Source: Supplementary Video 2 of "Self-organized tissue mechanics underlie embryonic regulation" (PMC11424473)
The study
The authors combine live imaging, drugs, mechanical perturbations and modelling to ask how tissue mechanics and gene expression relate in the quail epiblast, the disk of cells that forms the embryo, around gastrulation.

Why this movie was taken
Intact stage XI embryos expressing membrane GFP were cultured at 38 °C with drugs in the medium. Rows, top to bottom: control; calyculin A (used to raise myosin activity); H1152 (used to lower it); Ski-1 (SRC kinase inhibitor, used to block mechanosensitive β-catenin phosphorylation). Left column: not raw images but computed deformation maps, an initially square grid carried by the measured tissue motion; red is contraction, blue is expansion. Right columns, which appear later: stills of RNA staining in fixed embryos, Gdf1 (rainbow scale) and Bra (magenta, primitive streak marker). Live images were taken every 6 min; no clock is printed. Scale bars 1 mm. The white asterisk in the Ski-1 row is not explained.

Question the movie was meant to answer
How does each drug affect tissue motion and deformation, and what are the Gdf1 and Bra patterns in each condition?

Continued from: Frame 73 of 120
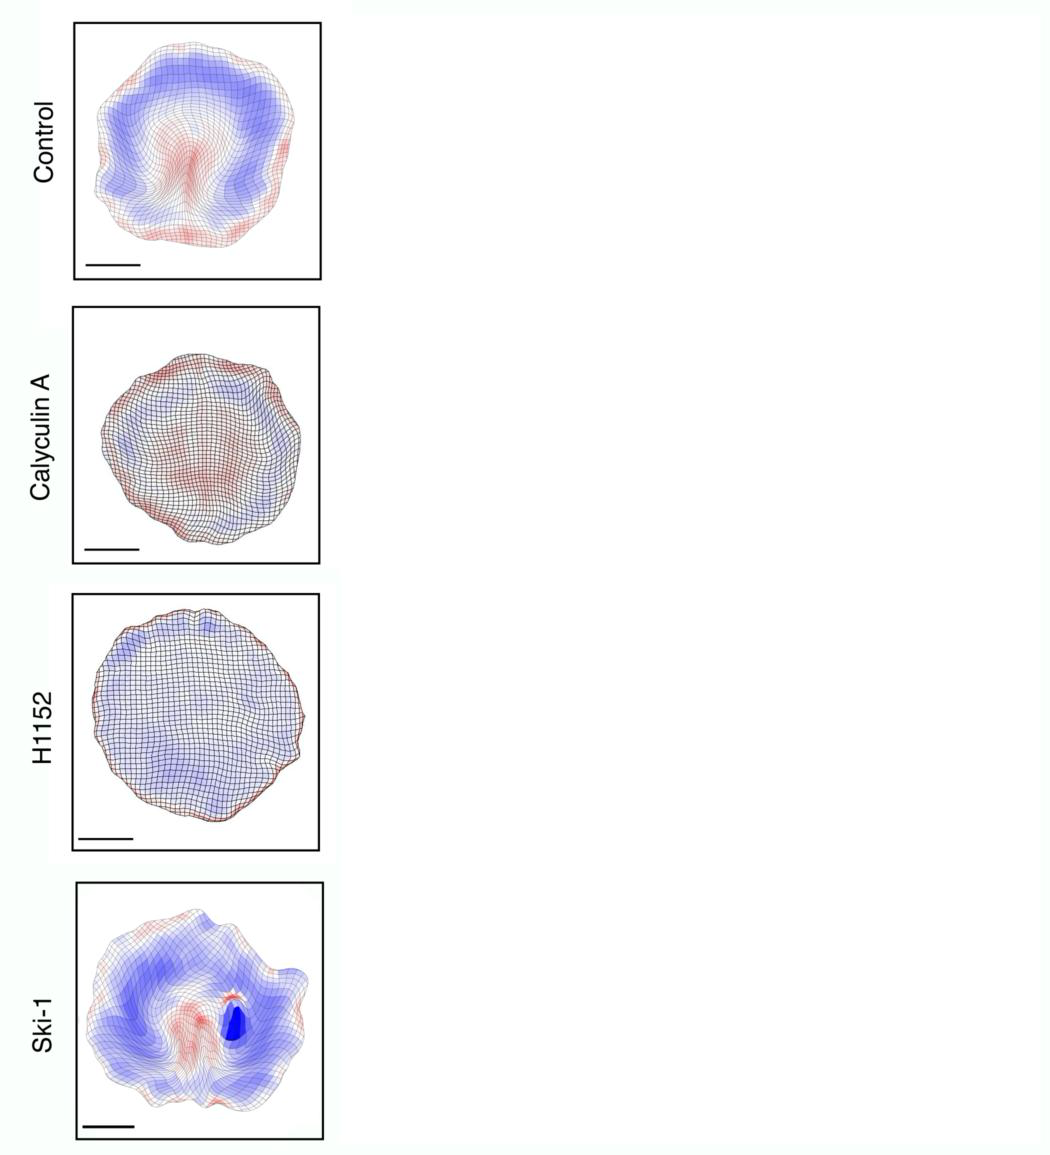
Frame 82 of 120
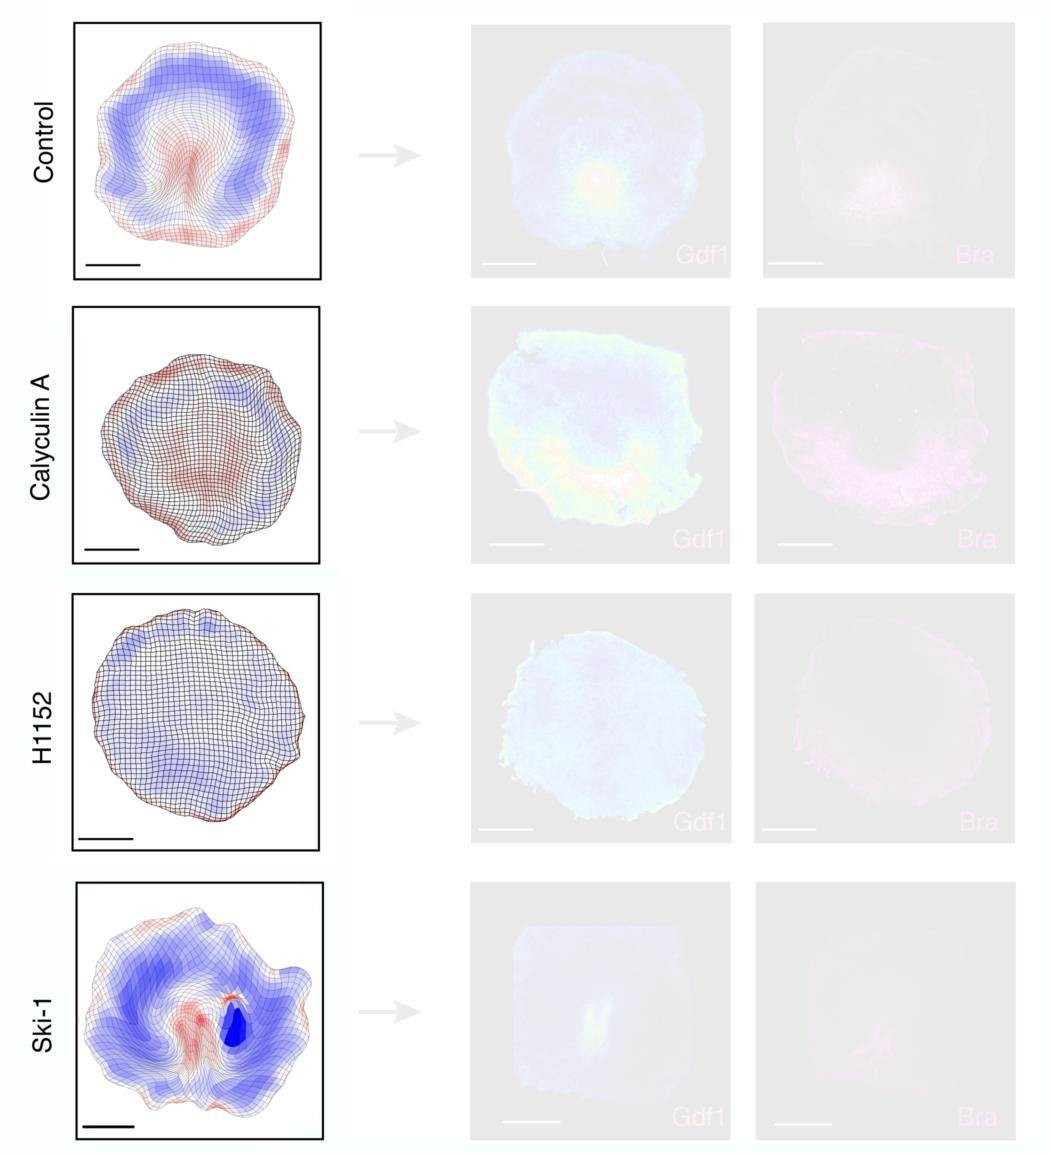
The control epiblast has focused Gdf1 and Bra in its posterior territory, where the map shows midline convergence; this firmly supports the lower side as posterior. The RNA stills of fixed embryos are only fading in, so expression levels remain provisional.

The calyculin A embryo expresses both genes across a broad posterior crescent reaching up the flanks. Raised contractility may widen the inducing domain, but poor convergence could also leave an originally wide crescent ungathered. The H1152 embryo lacks a focused Gdf1 peak and shows only faint, diffuse Bra. Failed convergence alone should leave a crescent, so weak contraction probably reduces expression too.

The Ski-1 embryo retains a narrow midline Gdf1 streak but only a faint posterior trace of Bra, despite convergence. This suggests that movement alone does not secure normal expression, as expected if SRC links mechanics to transcription.

Ski-1 tissue still spreads; the other maps are unchanged because their sequences have ended, not because the tissue is known to have stopped moving.

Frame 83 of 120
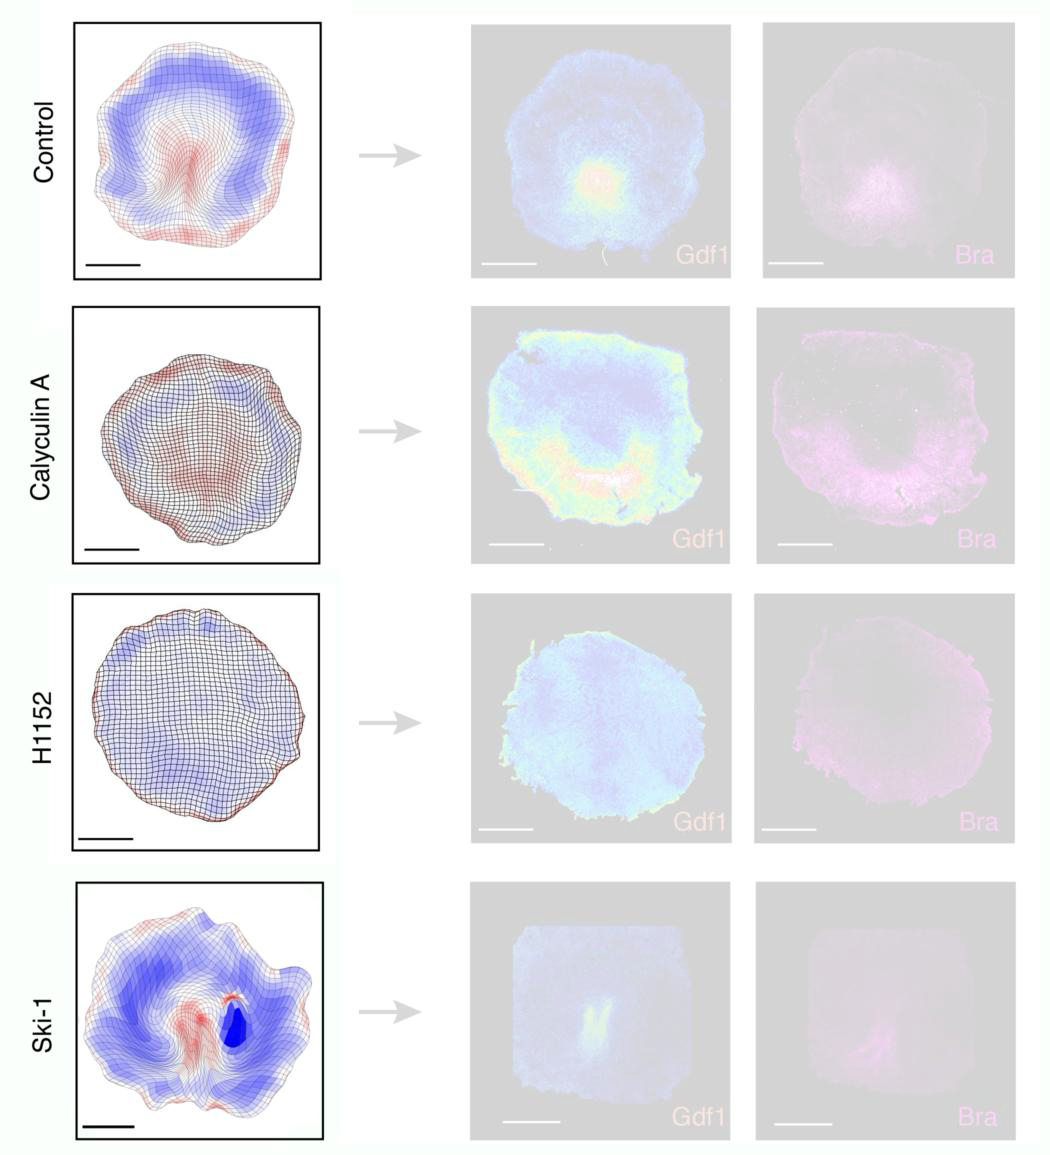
The Ski-1 map alone still advances, with the tissue spreading a little more; the other maps have ended. The fixed-tissue stills are simply becoming clearer, so the stronger signals are not rising transcription.

The Ski-1 embryo expresses some Bra, in a weak patch at the posterior midline near its Gdf1 streak. Gdf1 there forms a short, paired stripe, weaker than the control focus. Convergence apparently gathers the expressing cells, while SRC inhibition probably limits how strongly they express both genes.

The H1152 embryo has faint, broad Bra around its lower periphery, which fits an ungathered territory with low expression. Its Gdf1 is diffuse without a posterior peak, so some of it may be background.

Under calyculin A, Bra follows the wide Gdf1 crescent but largely spares the centre and anterior, so raised myosin activity probably broadens a posterior competence bias without erasing it. Moderate Gdf1 also forms a band around the rest of the periphery, including anteriorly. The band fades inward over a few tenths of a millimetre, so it may be low extraembryonic expression as well as edge staining.

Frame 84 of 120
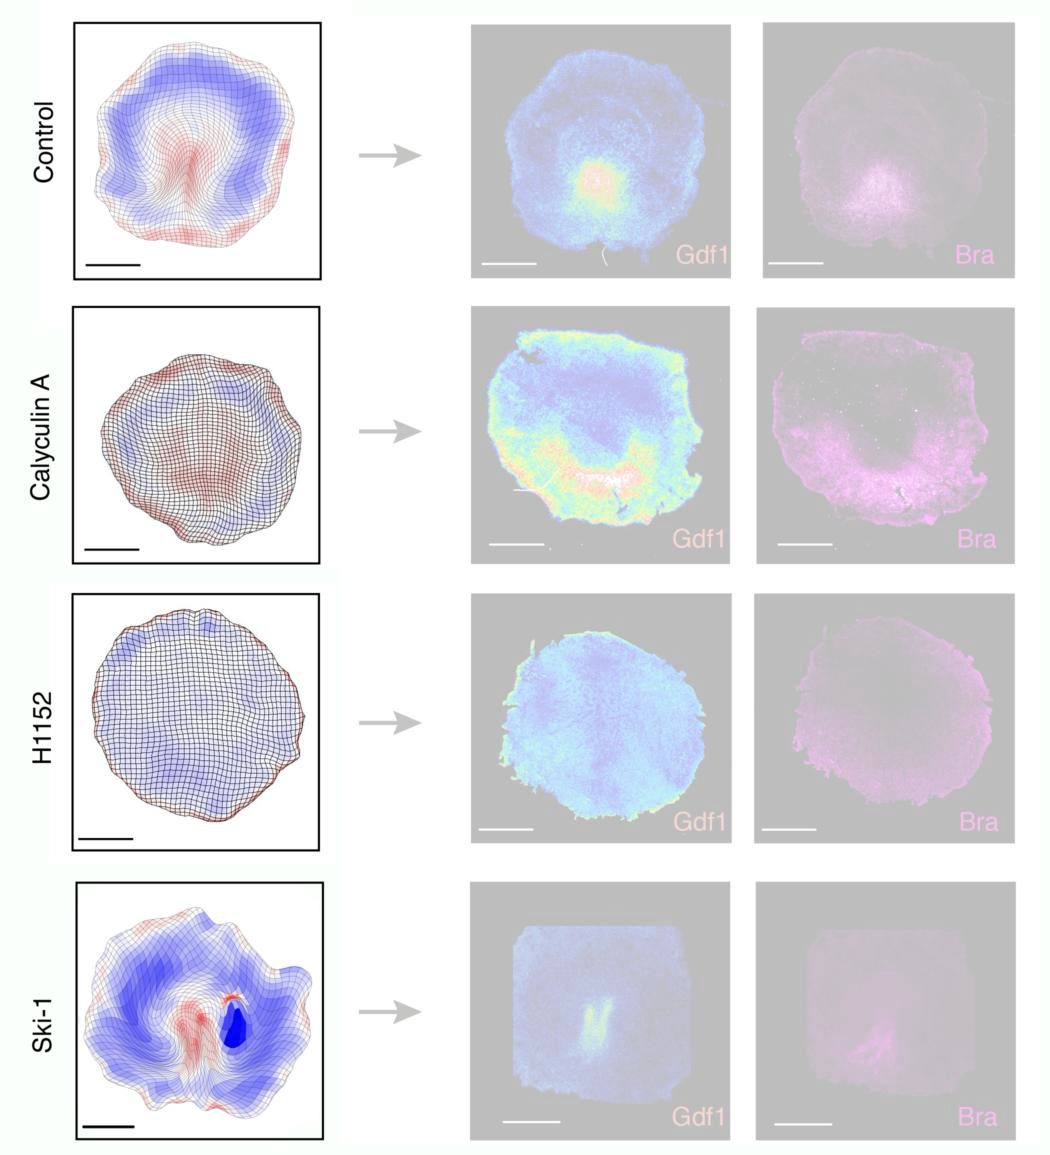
The Ski-1 tissue still spreads slightly in its map; the others have ended. The fixed-embryo stills are only becoming less veiled, so no gene is being switched on here.

The clearer stills refine the H1152 embryo. Its Bra is weak but extends around much of the periphery, strongest in the lower half and fading toward the centre and top. Its Gdf1 stays low across the disk, with a mild dip along the middle and no midline focus. This fits peripheral tissue that keeps some competence to express Bra but is neither gathered nor strongly induced when ROCK-dependent contraction is weak. The bright Gdf1 fringe follows the ragged cut edge, so it is probably trapped stain.

The control, calyculin A and Ski-1 patterns hold as described, though comparing levels should wait until the stills are fully shown.

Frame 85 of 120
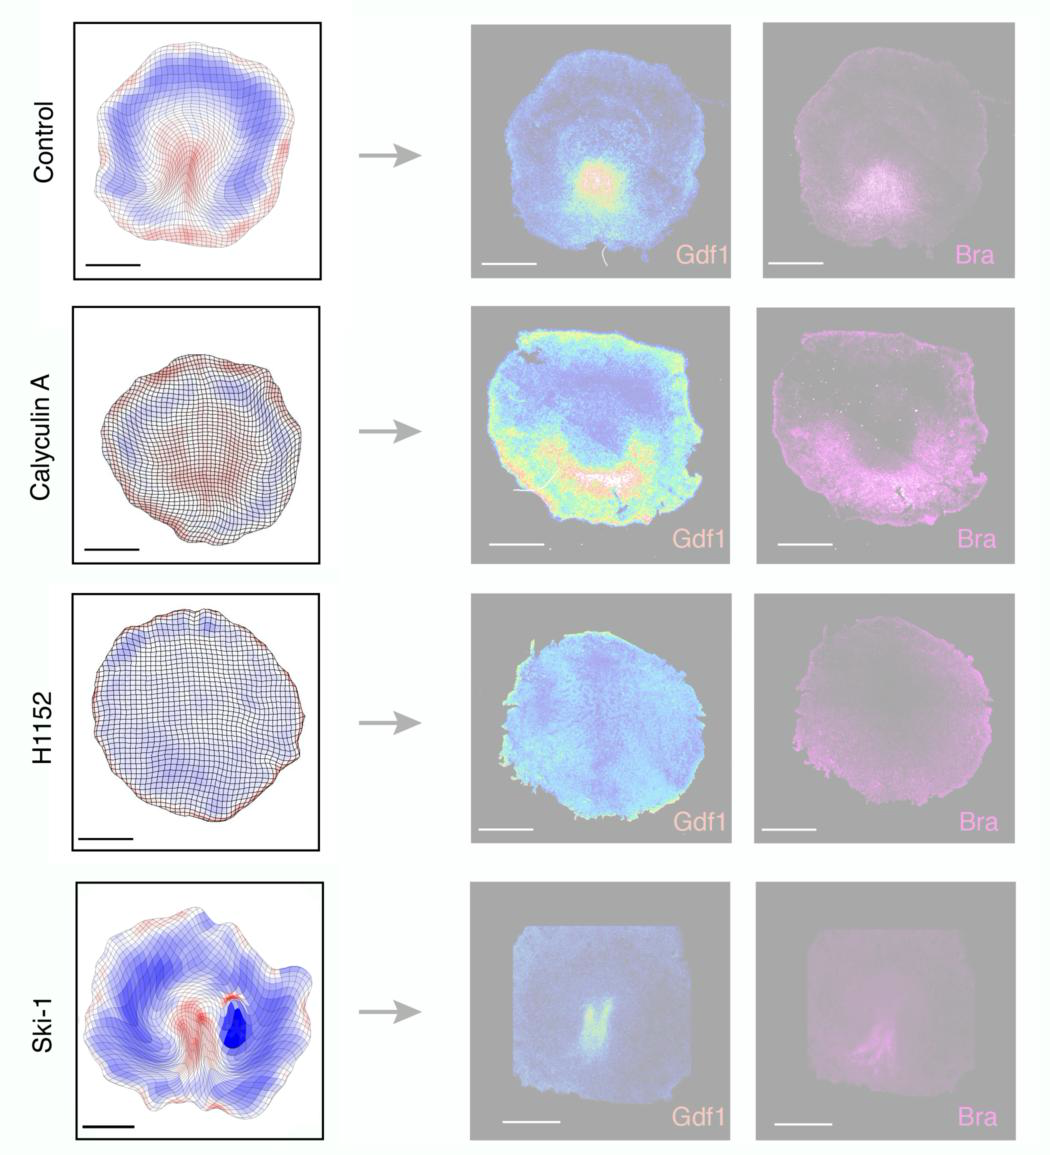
The Ski-1 map makes its last small advance here, still spreading when its record ends. The fixed-tissue stills are only clearing further, so this is not new transcription.

The H1152 embryo's Gdf1 looks patchy, low on parts of both flanks as well as along the middle. It is slightly higher in the lower left, roughly where Bra is also strongest. This could be a residual posterior bias that weak contraction has neither gathered nor amplified, though uneven staining near the ragged edge could contribute.

In the Ski-1 embryo, Bra forms a weak fan at the posterior midline, spreading toward the margin, whereas Gdf1 keeps its short paired stripe. The tissue therefore appears to retain some midline organisation of both genes despite low signal, which fits convergence continuing while SRC inhibition limits induction.

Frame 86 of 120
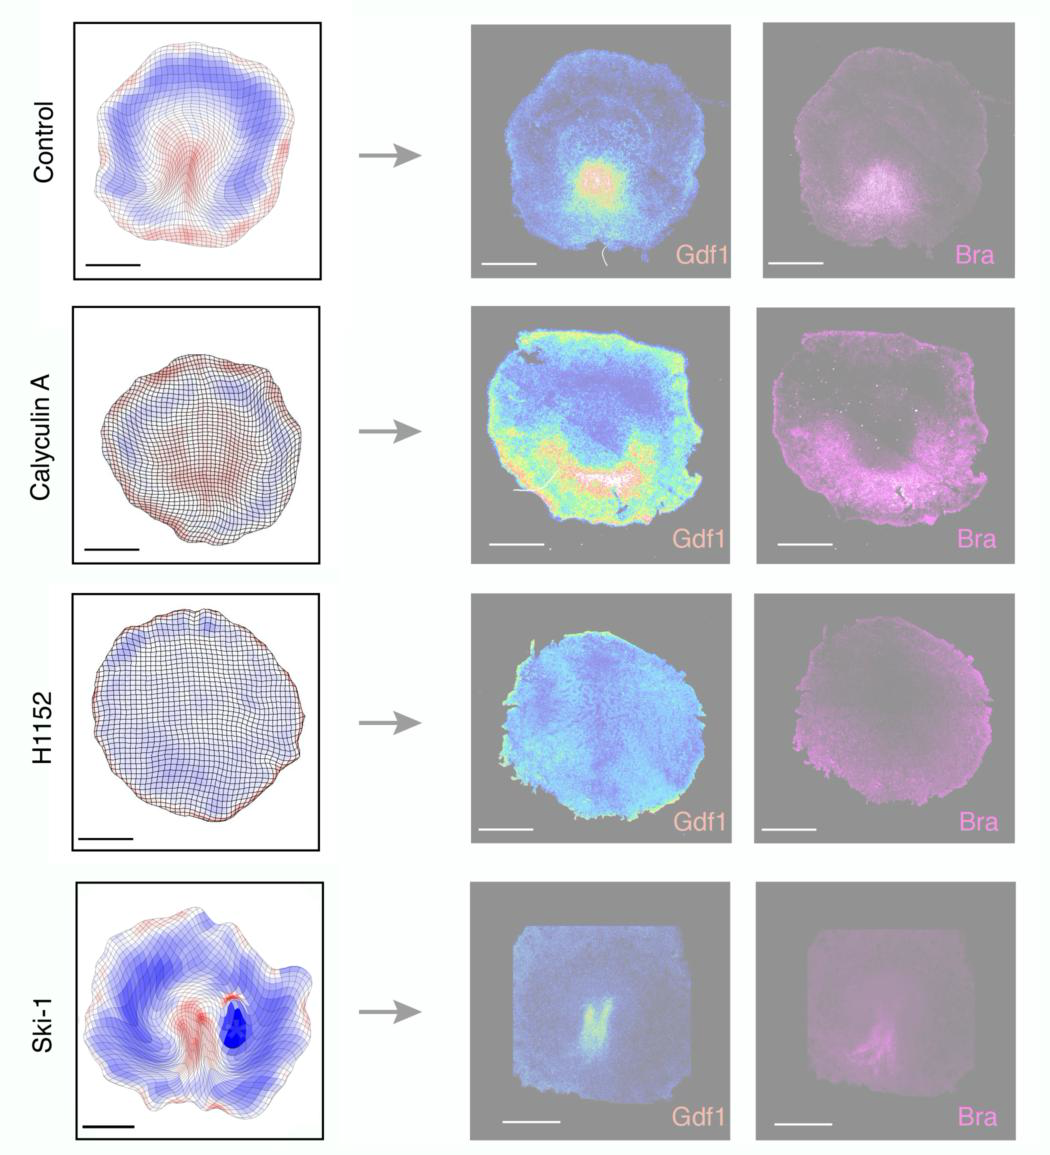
The embryos did not change: the maps are static, and the fixed-tissue stills are only clearing further, so none of the added brightness is new transcription.

The clearer Bra stills suggest that the Ski-1 and control embryos share an outline and differ mainly in level. In both, the Bra domain is broad toward the posterior margin and narrows toward the centre, as expected if posterior cells are still being gathered to the midline. The Ski-1 fan is much weaker and leans to one side. This fits SRC inhibition lowering induction more than it disrupts tissue movement, although staining and display may differ between embryos. The Ski-1 tissue has straight edges, so it was probably trimmed or cropped, and its outer margin cannot be compared with the others.

The H1152 embryo still shows peripheral Bra without a midline domain, the opposite arrangement, consistent with failed convergence.

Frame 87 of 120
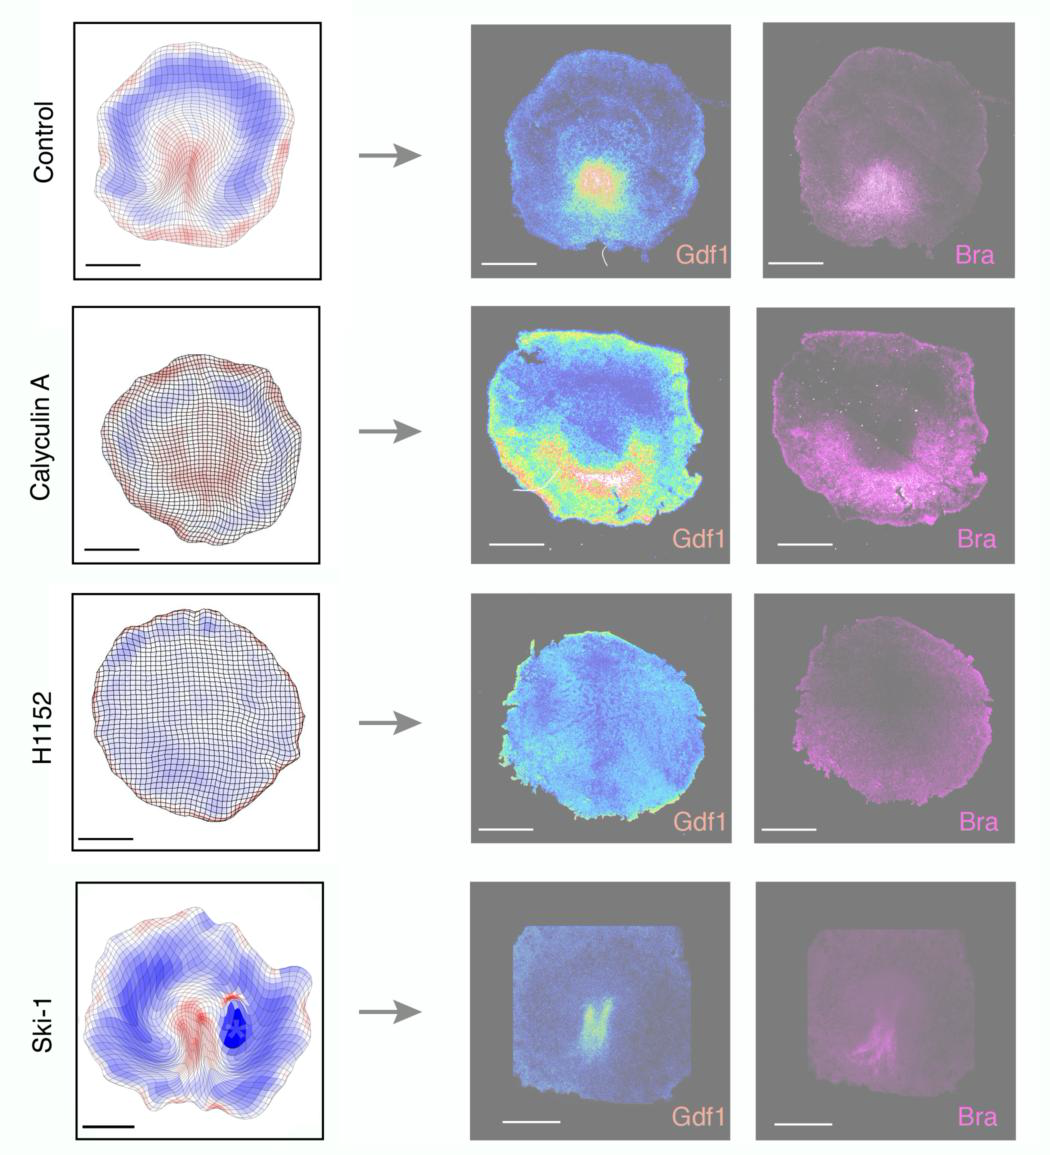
The embryos did not change: the maps are static and the fixed-tissue stills are only clearing further, so the stronger contrast is not new expression.

An asterisk is now emerging over the Ski-1 embryo's abnormal flank spot. The authors evidently single this spot out, which fits my reading of a local hole or tracking failure rather than ordinary epiblast stretch. The mark does not say which, so the spot should be left out when judging how SRC inhibition affects deformation. The remaining tissue still shows the midline contraction and surrounding horseshoe of expansion seen in the control, so the case for largely preserved convergence does not depend on it.

The gene patterns hold as described: focused in the control, a wide posterior crescent under calyculin A, weak and ungathered under H1152, and weak but midline-organised under Ski-1.

